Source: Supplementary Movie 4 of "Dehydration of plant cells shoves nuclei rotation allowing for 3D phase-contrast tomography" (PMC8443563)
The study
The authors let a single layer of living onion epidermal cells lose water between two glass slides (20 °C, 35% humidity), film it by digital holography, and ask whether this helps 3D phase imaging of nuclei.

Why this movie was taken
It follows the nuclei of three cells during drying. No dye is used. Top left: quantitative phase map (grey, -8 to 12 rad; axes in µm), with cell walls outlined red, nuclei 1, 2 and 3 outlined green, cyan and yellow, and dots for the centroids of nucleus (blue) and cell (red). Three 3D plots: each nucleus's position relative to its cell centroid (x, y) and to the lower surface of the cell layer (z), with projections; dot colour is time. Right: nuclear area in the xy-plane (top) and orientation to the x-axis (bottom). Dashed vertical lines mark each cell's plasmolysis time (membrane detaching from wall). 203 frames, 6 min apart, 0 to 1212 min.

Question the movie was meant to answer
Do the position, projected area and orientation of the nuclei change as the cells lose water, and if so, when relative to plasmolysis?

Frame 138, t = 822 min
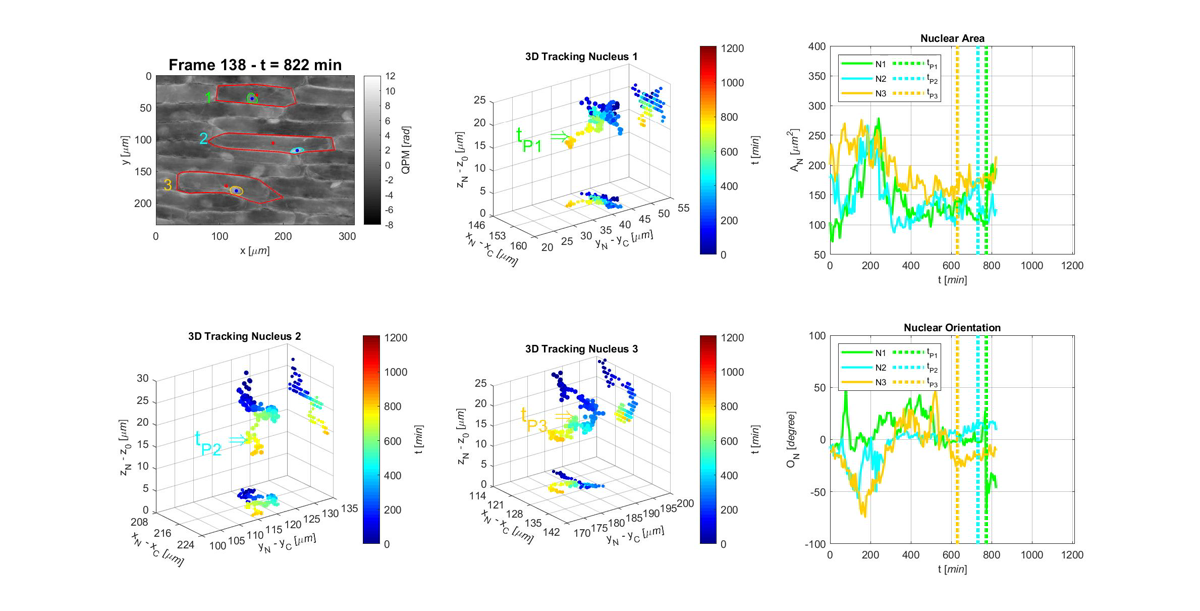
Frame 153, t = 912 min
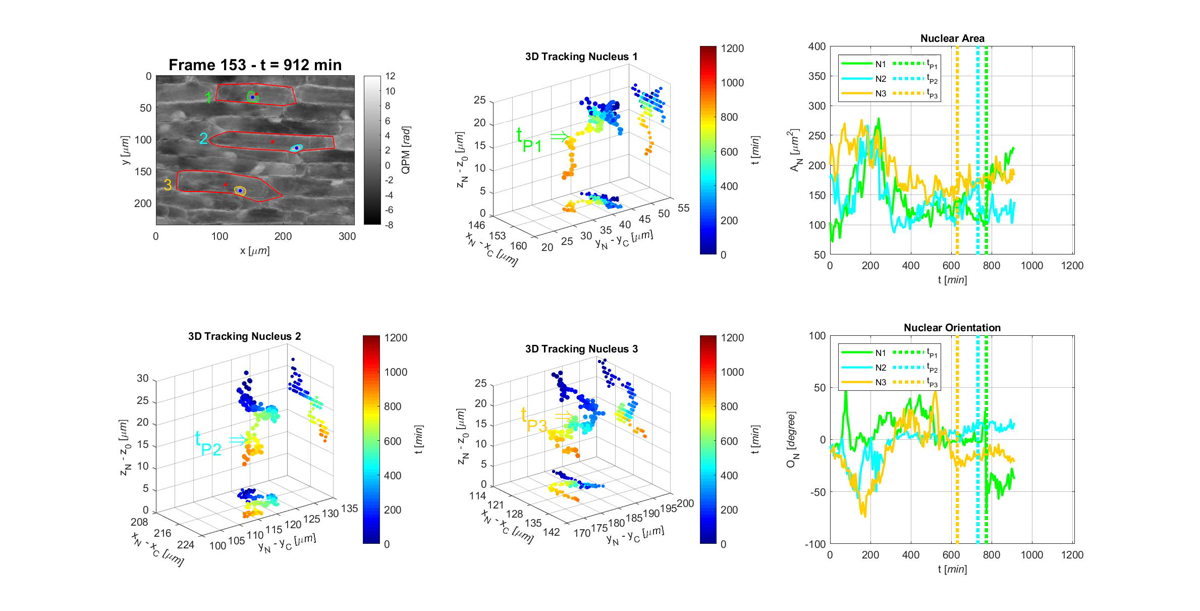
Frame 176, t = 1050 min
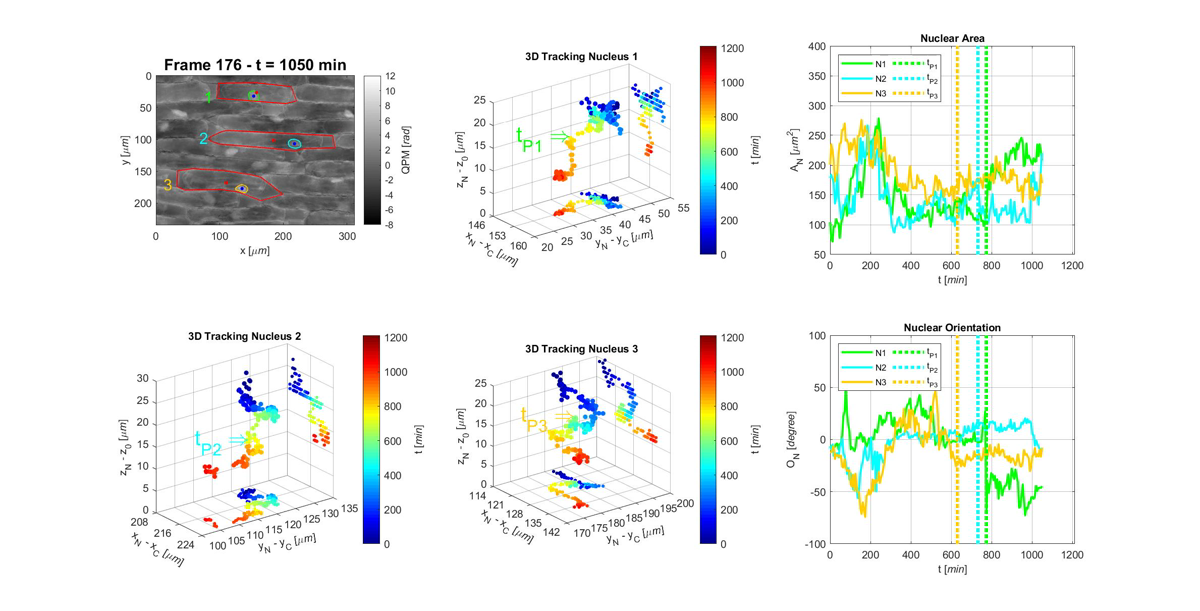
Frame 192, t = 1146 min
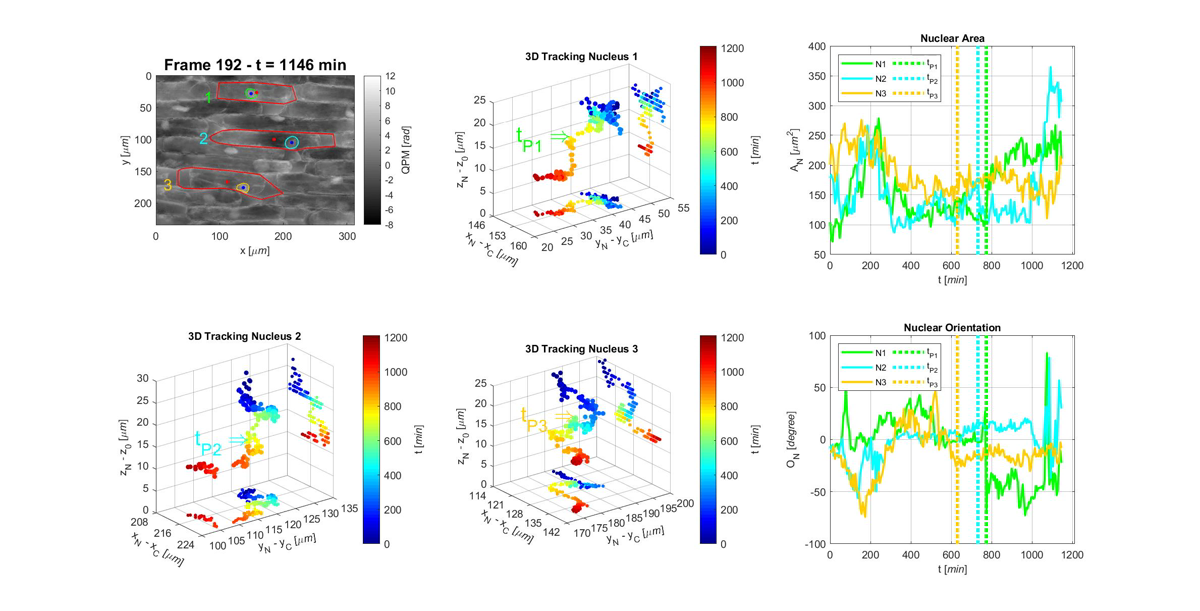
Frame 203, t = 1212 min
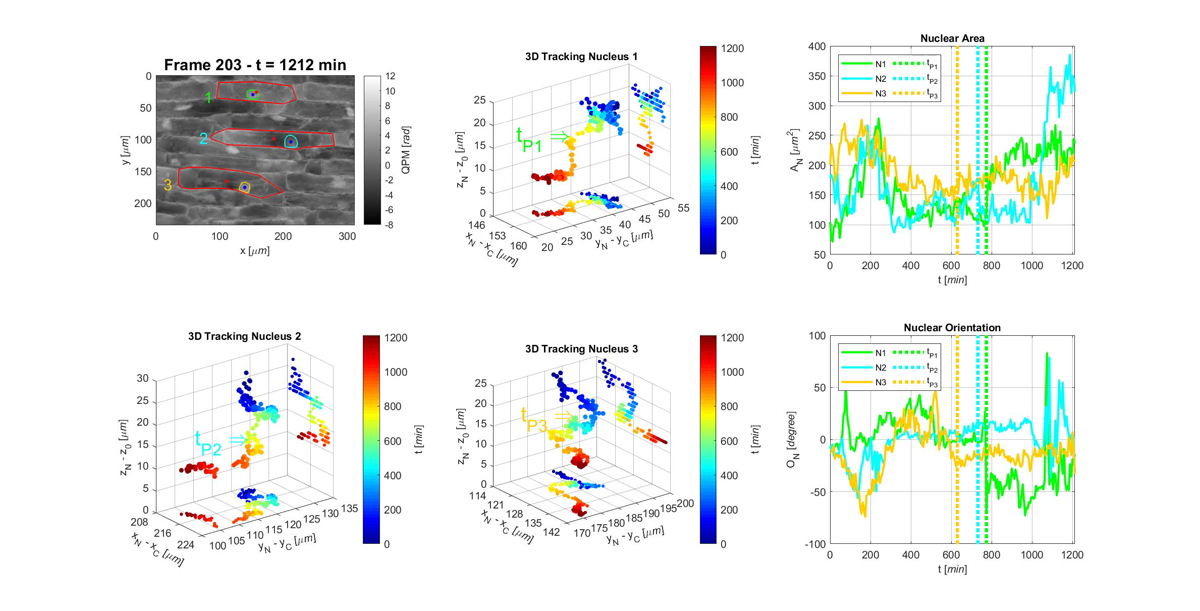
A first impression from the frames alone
Nucleus 2 spreads to more than twice its area in a drying, plasmolysed cell, with its optical mass roughly conserved. Seen: area rises from about 150 to over 315 µm² within about 5 frames, peaks near 365-385 and stays high for over two hours, while phase contrast falls from 5-6 rad (lens, before release) to about 2.5. Inference: area times contrast is roughly 120-150 x 5-6 before and 340 x 2.5 after, so the nucleus spreads its optical mass rather than clearly gaining or losing it. That fits face-on flattening or dilution with sap-like fluid, and disfavours a merely generous outline or bulk loss of contents. The area exceeds any value this nucleus reached while reorienting in the turgid cell (about 265), so rolling alone is not enough: the nucleus has probably changed shape or volume. Swelling after membrane or tonoplast failure would be unexpected during water loss and could mark cell death.

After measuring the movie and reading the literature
Plate-shaped nucleus probably rolls face-on while drying
Late in drying, one of three tracked onion nuclei more than doubles its outlined area and turns faint, most likely because a plate-shaped nucleus rolls from edge-on to face-on; no measurement here requires swelling or cell death.

The event is real, but it is one event in one of three tracked nuclei. The plotted area of nucleus 2 rises from about 140 to 325-365 µm² between 1040 and 1100 minutes. In Movie 1, which shows the same field without nuclear outlines, a bright lens becomes a dim, round disc between frames 174 and 180.

The test that would settle the cause, tomography or raw phase through this event, cannot be run here. The nearest usable evidence favours a roll. The outline's long axis stays near 20 µm while its short axis grows from 10 to 17 µm, and peak phase falls from 7.5 through 5.2 to 3.5 rad. The same nucleus showed a similar disc early in the turgid cell (3.3 rad, 221 µm² in averaged frames) and later closed to a lens. Authors' tomograms are plates 5.6-11.6 µm thin and 15-27 µm long.

Depth is the best discriminator, though inferred. A lens only 6-7 µm deep would need an index step of 0.09-0.10 to give 7.5 rad; a plate 17 µm deep on edge needs 0.037, near the 0.041-0.048 of the later disc. Mean reported steps are about 0.05-0.06.

Several measurements go against a simple roll. The fitted long axis rises from 15.3 to 18.3 µm, and the fitted phase integral is not conserved, rising 60-75% across the last step. The chord widens to 19 µm in the last frames. Three of four nuclei I measured widen late, and nucleus 1 does so without becoming fainter; only one neighbour narrows. In the independent sample, Movie 8, only 1 of 8 nuclei showed a strong trade-off of width against brightness, 2 weakly and 5 not. Rolling therefore explains nucleus 2 well but is not shown here for nuclei generally, and flattening by cell collapse stays at about 12%.

The first reader's two arguments for spreading fail as tests. Conserved optical mass is predicted by both rolling and flattening, and my estimates of it depend on background. The claim of exceeding any earlier area rests on drawn outlines, which run from about 1.1 to 1.8 times the half-maximum area; depending on the fit, the late disc at frames 178-192 is smaller than, equal to or larger than the early one. The excess is neither shown nor excluded.

Swelling with cell death is untested, with no viability marker, and the opened papers on dying nuclei report shrinkage or unchanged size. The source paper plots this rise in Fig. 3d and attributes area changes to rotation. Figs 1-6 were all opened. What is left as new is only a check of this one step.

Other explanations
1. Flattening as the drying cell loses height (about 12%). For: 3 of 4 nuclei measured late get wider (N1 134 to 279-300, N2 83 to 198-276, N3 115 to 130-176 µm²); long-axis growth late. Against: the index argument; the early disc of similar size and phase; neighbour L narrows in the same period (short axis 15.3 to 6.5 µm; also).
2. Swelling or dilution after tonoplast or membrane failure, marking death (about 4%). For: non-conserved fitted integral; N1 roughly doubles peak x area late (647 to 1401-1506), though its surroundings are bright and confound the fit. Against: N2's late disc is close to its early one; protoplast outline persists to the last frame; nuclear shrinkage, not swelling, is reported after tonoplast rupture. No viability marker, so death is untested.
3. Oversized outline only (about 2% for the step): excluded for the step by Movie 1. For the excess over the early maximum (about 345-385 against 265 plotted) it is a live explanation: outline/fit area ratio varies from about 1.1 to 1.8. But the fits disagree on the excess: early disc 193 (per-frame median), 221 (average) or 281 µm² against 198-246 at frames 178-192 and 276-326 at 193-203. So the excess is neither shown nor excluded.
4. Other (about 2%).

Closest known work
Nearest: PMC8443563 (opened): same data; plots this rise and reads area changes as rotation. Left over: a check of this one late step against the unoutlined phase map, not a new phenomenon.
PMC3466136 (opened): lace plant cell death; vacuole swelling flattens the nucleus against the membrane, and the nucleus shrinks after tonoplast rupture. Opposite direction to the proposed swelling.
PMC7333911 (opened): dead onion nuclei keep their size or shrink to about half their diameter without oxygen.
PMC4844282 (opening only): plasmolysis review; opening concerns the cytoskeleton.

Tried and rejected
Free sloping-background fit: late sizes unstable. Integrated phase as a test: both rolling and flattening predict conservation, and the value depends on background. Neighbour M: masks leaked from frame 123, not used. Neighbour L's frame-150 mask was ragged. A check gave no output; its test was split into checks. Movie 8 as general support: by eye it looked good, but the count was 1 of 8 strong, so that claim is dropped.

